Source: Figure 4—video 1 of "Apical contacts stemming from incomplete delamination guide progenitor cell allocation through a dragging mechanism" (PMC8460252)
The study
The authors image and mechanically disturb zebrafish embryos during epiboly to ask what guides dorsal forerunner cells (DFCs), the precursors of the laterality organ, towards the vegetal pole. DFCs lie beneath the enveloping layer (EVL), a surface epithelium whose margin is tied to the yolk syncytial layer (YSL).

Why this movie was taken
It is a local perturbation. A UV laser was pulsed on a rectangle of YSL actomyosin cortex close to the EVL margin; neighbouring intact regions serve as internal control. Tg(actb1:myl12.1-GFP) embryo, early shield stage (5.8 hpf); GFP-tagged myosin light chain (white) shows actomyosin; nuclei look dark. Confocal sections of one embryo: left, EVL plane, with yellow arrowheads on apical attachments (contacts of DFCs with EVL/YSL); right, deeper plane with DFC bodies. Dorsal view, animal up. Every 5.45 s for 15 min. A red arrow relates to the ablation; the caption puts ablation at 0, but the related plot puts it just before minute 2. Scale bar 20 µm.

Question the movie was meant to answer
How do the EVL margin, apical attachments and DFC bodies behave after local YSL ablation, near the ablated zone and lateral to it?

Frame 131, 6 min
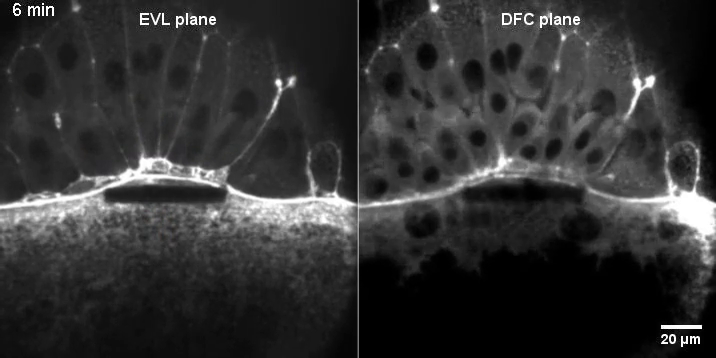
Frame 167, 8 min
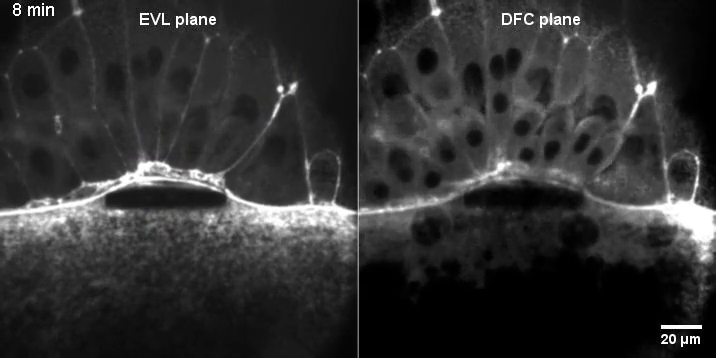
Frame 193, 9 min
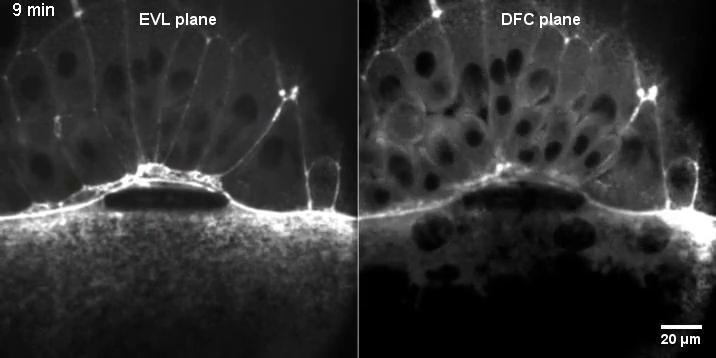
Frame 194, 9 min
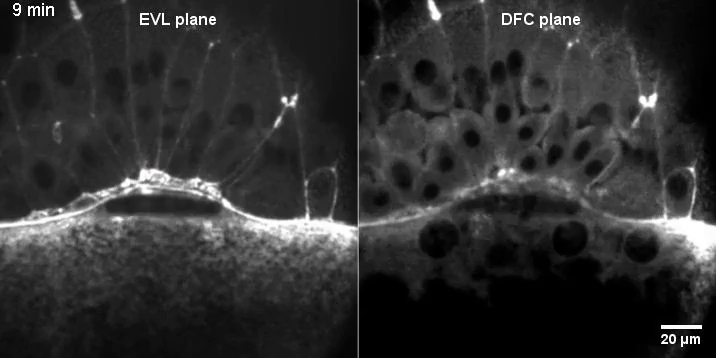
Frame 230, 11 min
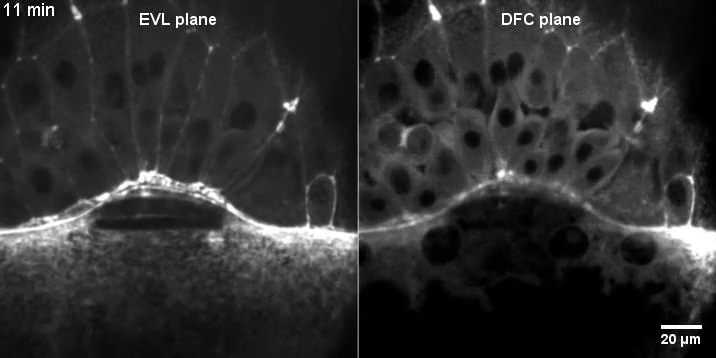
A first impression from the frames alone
The strand to the forked attachment loses its tense look: its triangular foot collapses, it bows, then its lower part loses myosin. Seen: until about frame 138 the strand is nearly straight and ends in a tent-shaped foot drawn out of the marginal cluster. From about frames 146-186 it curves and the foot flattens into the margin. From frame 194 the long lower part is faint and partly doubled, while myosin remains in a compact satellite next to the fork. Inference: a straight strand with a pulled-out foot fits tension, and bowing fits tension loss once the margin at its base slows. The fork keeps advancing with the flank, so it would approach a stalled base along the animal-vegetal axis. Falling myosin could then be a tension-dependent response of the junction. Alternatives are normal maturation of the attachment or the strand leaving the focal plane.

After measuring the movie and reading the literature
Strand stretches, not slackens; fading falls at break
In the one strand available, next to the yolk-surface cut, the ends move apart and its foot flattens slowly with no sign of slackening, while its sudden fading falls on a break in the recording, so how and when it lost myosin cannot be seen.

What cannot be tested comes first. There is one strand in one embryo, no uncut myosin control, no recoil measurement and no z-stack. Tension, the causal role of the cut and depth are therefore untested.

What is seen. The strand has a tent-shaped foot that disappears: about 4 um tall before the cut, 1.5 um by frame 130 and below zero by 190. The fall is gradual and starts soon after ablation, not at frame 146. Tilting of the cluster would contribute to it.

The slack reading is not supported in this strand. Between frames 58 and 193 the chord grows from 37.6 to 45.4 um and the arc equally; the ends hold about 40 um apart along the animal-vegetal axis and separate sideways by about 10 um. Whole-strand bow is no larger at 186-193 than at 85-115. Two measurements lean the other way: the lower part alone bows by under a micron more, peaking near frame 150, and the intact-side junction from the same fork is straighter. In an uncut ZO-1 embryo, 9 of 12 usable traces are at least as bowed, but these are hand-picked and weak.

The fading coincides with a break in the recording. Frame 193 to 194 is the largest image change in the file; all tissue jumps 6-7 px and correlation falls from 0.998 to 0.64. Lower-strand contrast falls from 19 to 8.6 there and is nearly constant on either side. The suddenness is therefore an artefact. The loss itself is not settled. Nine other junctions keep 0.69-1.37 of their contrast, in both directions, while the lower strand keeps 0.42 and the upper 0.51, less than 9 of 9. Sharpness scarcely changes, which speaks against simple defocus. New deep-cell detail suggests some change of section. Real loss during unrecorded time and an optical change are about equally likely. The intact-side fork junction also fades later, so fading is not specific to the strand beside the cut. The second line of the doubled strand lies at the DFC-body edge and is resolved before the break in 2 of 5 sampled frames.

In the paper, Figure 4A prints both states without comment, 4B plots DFC positions and 4C-E measures recoil; Figure 4 supplement 1 is a genetic perturbation without strand shape. Methods mention repeated ablation pulses, a possible reason for the pause (inferred). Straightness as a sign of tension is known in fly tissue.

Verdict: foot flattening and lengthening are real in one strand; slackening is not supported; the abrupt fade is an artefact of the break, and its cause is open.

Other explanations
(a) Tension loss and slack (first reader): about 7%. For: foot flattening after the cut, small lower-part bow rise, strand more curved than its intact-side neighbour. Against: lengthening, flat whole-strand bow. A stretched junction can still lose tension by viscous relaxation, which shape cannot exclude.
(b) Real myosin loss in the gap, by dilution on stretching or maturation into the compact satellite: about 50% as a contributor. For: drop exceeds 9 of 9 comparators; upper strand keeps thinning (20.5 to 10.0). Against a cut-specific cause: the intact-side fork junction also fades later. Against a steady loss: almost none in the lower strand inside either block.
(c) Bleaching or uniform gain alone: below 5%. Panel mean falls only about 5% after 193; 3 of 9 junctions brighten.
(d) Foot flattening caused by the cut: about 55%. Flat before, falling after, but n = 1, short baseline, no control; normal gathering or cluster tilt are alternatives.

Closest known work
Nearest: PMC8460252 (opened), the source of this movie. Same: attachments bear vegetal pulling tension; local YSL ablation slows EVL and nearby DFCs. Different: this strand's shape, foot and myosin are not analysed. Left as new: a single-strand description of lengthening and foot flattening, no more.
PMC6291457 (opened, passages): fly amnioserosa, straightness correlates with tension by recoil, stretch moves myosin to junctions. Supplies the reader's premise; here straightness barely changes.
PMC11175506 (abstract only): tension-to-buckling in fly histoblasts, with strong folding, unlike here.
Behrndt et al. 2012 (cited by the source for YSL ablation): not returned by the searches, not opened.

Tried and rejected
Ends approaching so the strand slackens: rejected, separation grows. Uniform bleaching or gain: rejected, 3 of 9 junctions brighten. My earlier claim that a focus change mostly explains the fading: narrowed, because sharpness is nearly unchanged and the strand drops more than 9 of 9 comparators. Automatic foot tracing after 194 failed and was discarded; the right-junction trace at frame 150 failed; fork tracking before about frame 49 caught the stem, so lengths start at 58. Uncut curvature in Figure 1 video 2: 20 hand-picked traces, 8 discarded as probable detours (chord/arc below 0.9). Of the other 12, 9 have bow/chord of at least 0.059, the strand's value at 186-193. They come from one ZO-1 embryo, repeat some junctions and may cross vertices, and the cutoff was chosen afterwards, so this is weak support only. At frame 194 the a check ridge may partly follow the DFC edge; a check profiles independently show the strand peak falling from prominence 29 to 9.

